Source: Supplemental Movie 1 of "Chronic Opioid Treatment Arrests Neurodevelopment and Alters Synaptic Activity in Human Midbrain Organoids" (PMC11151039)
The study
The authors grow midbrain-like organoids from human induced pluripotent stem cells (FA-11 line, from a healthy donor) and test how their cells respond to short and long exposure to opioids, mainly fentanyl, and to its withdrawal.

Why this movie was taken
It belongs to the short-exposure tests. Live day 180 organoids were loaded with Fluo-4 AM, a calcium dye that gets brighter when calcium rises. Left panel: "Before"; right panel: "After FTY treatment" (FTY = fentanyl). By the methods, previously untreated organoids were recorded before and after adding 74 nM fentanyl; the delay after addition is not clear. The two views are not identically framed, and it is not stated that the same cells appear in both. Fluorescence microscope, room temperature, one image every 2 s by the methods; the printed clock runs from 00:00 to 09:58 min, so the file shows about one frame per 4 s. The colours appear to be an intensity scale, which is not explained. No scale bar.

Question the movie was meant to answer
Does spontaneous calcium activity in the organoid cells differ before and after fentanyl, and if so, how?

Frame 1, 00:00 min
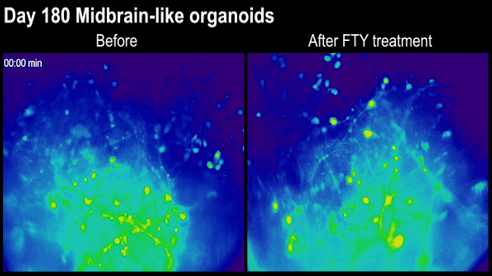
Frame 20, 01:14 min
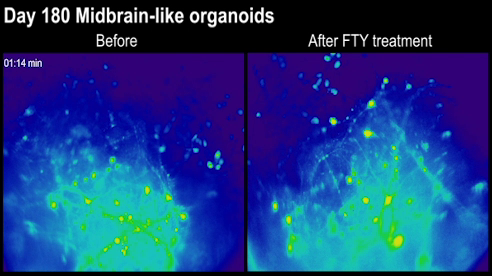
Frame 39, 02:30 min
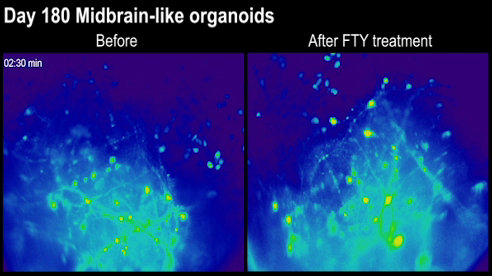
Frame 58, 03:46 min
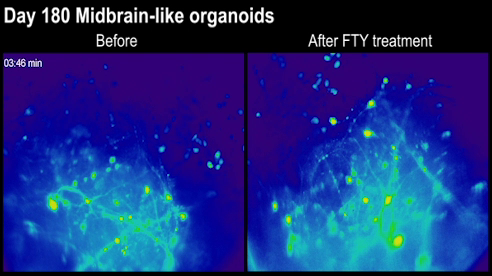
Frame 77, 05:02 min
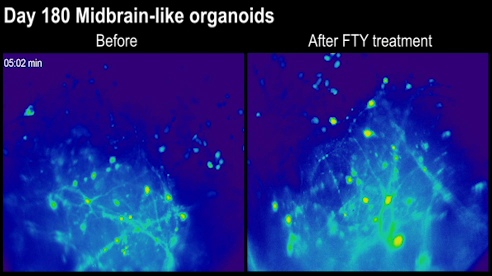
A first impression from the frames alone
The treated view has fewer active places, more than slower cycling at each place. The frame-by-frame count gave about 50 rises at some 19 places before fentanyl and 11 at about six after it. That is roughly 2.6 rises per active place against 1.8. The number of active places falls about threefold, while the rate per place falls only about 1.4-fold. Inference: if a drug effect is real, cells may drop out in an all-or-none way, for example those with µ-receptors, while the rest keep signalling much as before. A uniform damping of every cell would look different. The surviving rises also keep their duration and their spread along processes. Unmatched fields, the missing vehicle control and the display scale could produce the same pattern.

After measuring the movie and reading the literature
Fentanyl view: fewer active cells, also slower
In one pair of recordings, the view after fentanyl had 6 flickering places against 20 before, but the places still active were slower too, and the views cannot be shown to hold the same cells, so all-or-none drop-out is not demonstrated.

First, what is missing: no pixel-matched cells, no vehicle or naloxone arm for this experiment, no receptor labels. A cause cannot be tested here.

Seen: in one pair of views, 59 calcium rises at 20 places before fentanyl and 11 at 6 after. Over 15 analysis settings places fall 2.1-4.7-fold and rises per active place 1.2-1.9-fold. Planted rises are found equally in both panels, so visibility is not the reason above a modest size. The After places may be only 4-5 independent cells.

The interpretation is weaker. A place counts as active only if it rises at least once. If every cell slowed, many would not rise in ten minutes, so places would fall steeply and the rate among the rest only a little. Deleting Before rises at random to 11 leaves about 7.8 places; 6 were seen (P = 0.13). The result depends on how places are defined: in 10 of 15 settings the loss is not beyond this expectation, in 5 it is (P 0.004-0.048), and in all 15 the observed number is below it. Slowing explains most of the contrast; extra drop-out is possible.

The views could not be matched by registration, while a rotated crop of Before was recovered. Half-width windows within Before range from 16 places to 5. Movie 2 reuses the same untreated recording; its chronic-fentanyl panel has no events, with detection verified.

The paper already plots the effect. Fig. 2f shows ten numbered cells: 6 go flat, 4 stay active. Three After traces match movie cells in timing, and one clearly active After cell is absent from the figure. If the numbering is right, all 4 survivors slow, from about 27 rises to 10-13 (visual count). This contradicts 'the rest keep signalling much as before'. Against my reading, the same figure has fewer survivors than thinning predicts (4 against 6.3-7.2; P 0.003-0.03).

Mixed silencing and slowing by opioids is known: fentanyl in pontine units (PMC9621704), DAMGO in habenula (PMC4948872), and suppression without silencing in preBötzinger neurons (PMC8390004).

Conclusion: a real difference between two views, plotted in the paper, best read as a general fall in rate (about 50%) or different fields (about 25%), with possible extra drop-out. The receptor cause is inference only. Tracked cells, long baselines, vehicle and naloxone arms would decide.

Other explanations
1. Different field or cells, no drug effect needed (about 25% as the whole cause). FOR: full-field registration over rotation, scale and mirror gives r = 0.27-0.29 without a clear peak, a rotated crop of Before is recovered at 0.90; small-overlap hits of 0.38-0.52 cover a blurred edge, so partial overlap is not strictly excluded. Half-width windows inside Before range from 16 places/47 events to 5/17. AGAINST: those sparse windows keep about 3 events per place, After has 1.83, and After is a full panel with many bright somata.
2. General slowing plus extra silencing of some cells (about 15%). FOR: 15 of 15 settings and Fig. 2f point that way. AGAINST: 10 of 15 not significant; active cells may have been picked for Fig. 2f (regression to the mean).
3. All-or-none silencing with the rest unchanged, by mu-receptors (about 5%). FOR: 6 of 10 traces flat. AGAINST: 4 of 4 survivors slow; no receptor data on these cells.
4. Time, washing, temperature or bleaching without vehicle control (about 5% alone): Before dims strongly, but events fall only 33 to 26.
5. Display scale or detection: excluded by planting above amplitude 15; smaller events and saturated cells remain open.

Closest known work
Nearest: PMC11151039 (opened), the source; Fig. 2f plots the same silencing and slowing. Nearest outside: PMC9621704 (opened passages): fentanyl silences most rat pontine inspiratory units, while most expiratory units keep firing, slower; naloxone reverses. Same: mixed silencing and slowing; differs: tracked units, rat, reversal. PMC8390004 (opened passages): with DAMGO, Oprm1+ preBötzinger spiking is 'suppressed, but not silenced'; against a simple receptor all-or-none rule. PMC4948872 (opened passages): DAMGO hyperpolarises 5 of 12 habenula neurons, outward current in 7 of 15; subset responses known. PMC12856570 (opened passages): human iPSC neurons on electrode arrays, DAMGO with vehicle and naloxone, active electrodes and firing scored separately, but 2.5 µM raised active electrodes. PMC7719724 (opened passages): chronic methadone in cortical organoids, not acute calcium. Left as new: only the explicit split of active fraction from rate per cell in an organoid, and it is not established here.

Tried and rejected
Registration of the two views: no convincing overlap, controls recovered. Movie 2 as independent control: same untreated recording. A hand-merged count, 67 events at 19 places vs 12 at 5, gave thinning P = 0.003, but places were merged differently in the two panels; the uniform count gives P = 0.13. Because that choice matters, I ran 15 settings: P 0.004-0.61, 5 of 15 below 0.05. Six random Before places average as low as 11/6 events in only 2.5% of draws, which speaks against simple loss of places with unchanged rates, though it uses the hand-merged list. The first crop of the chronic panel held a black band; recropped, still 0 events.

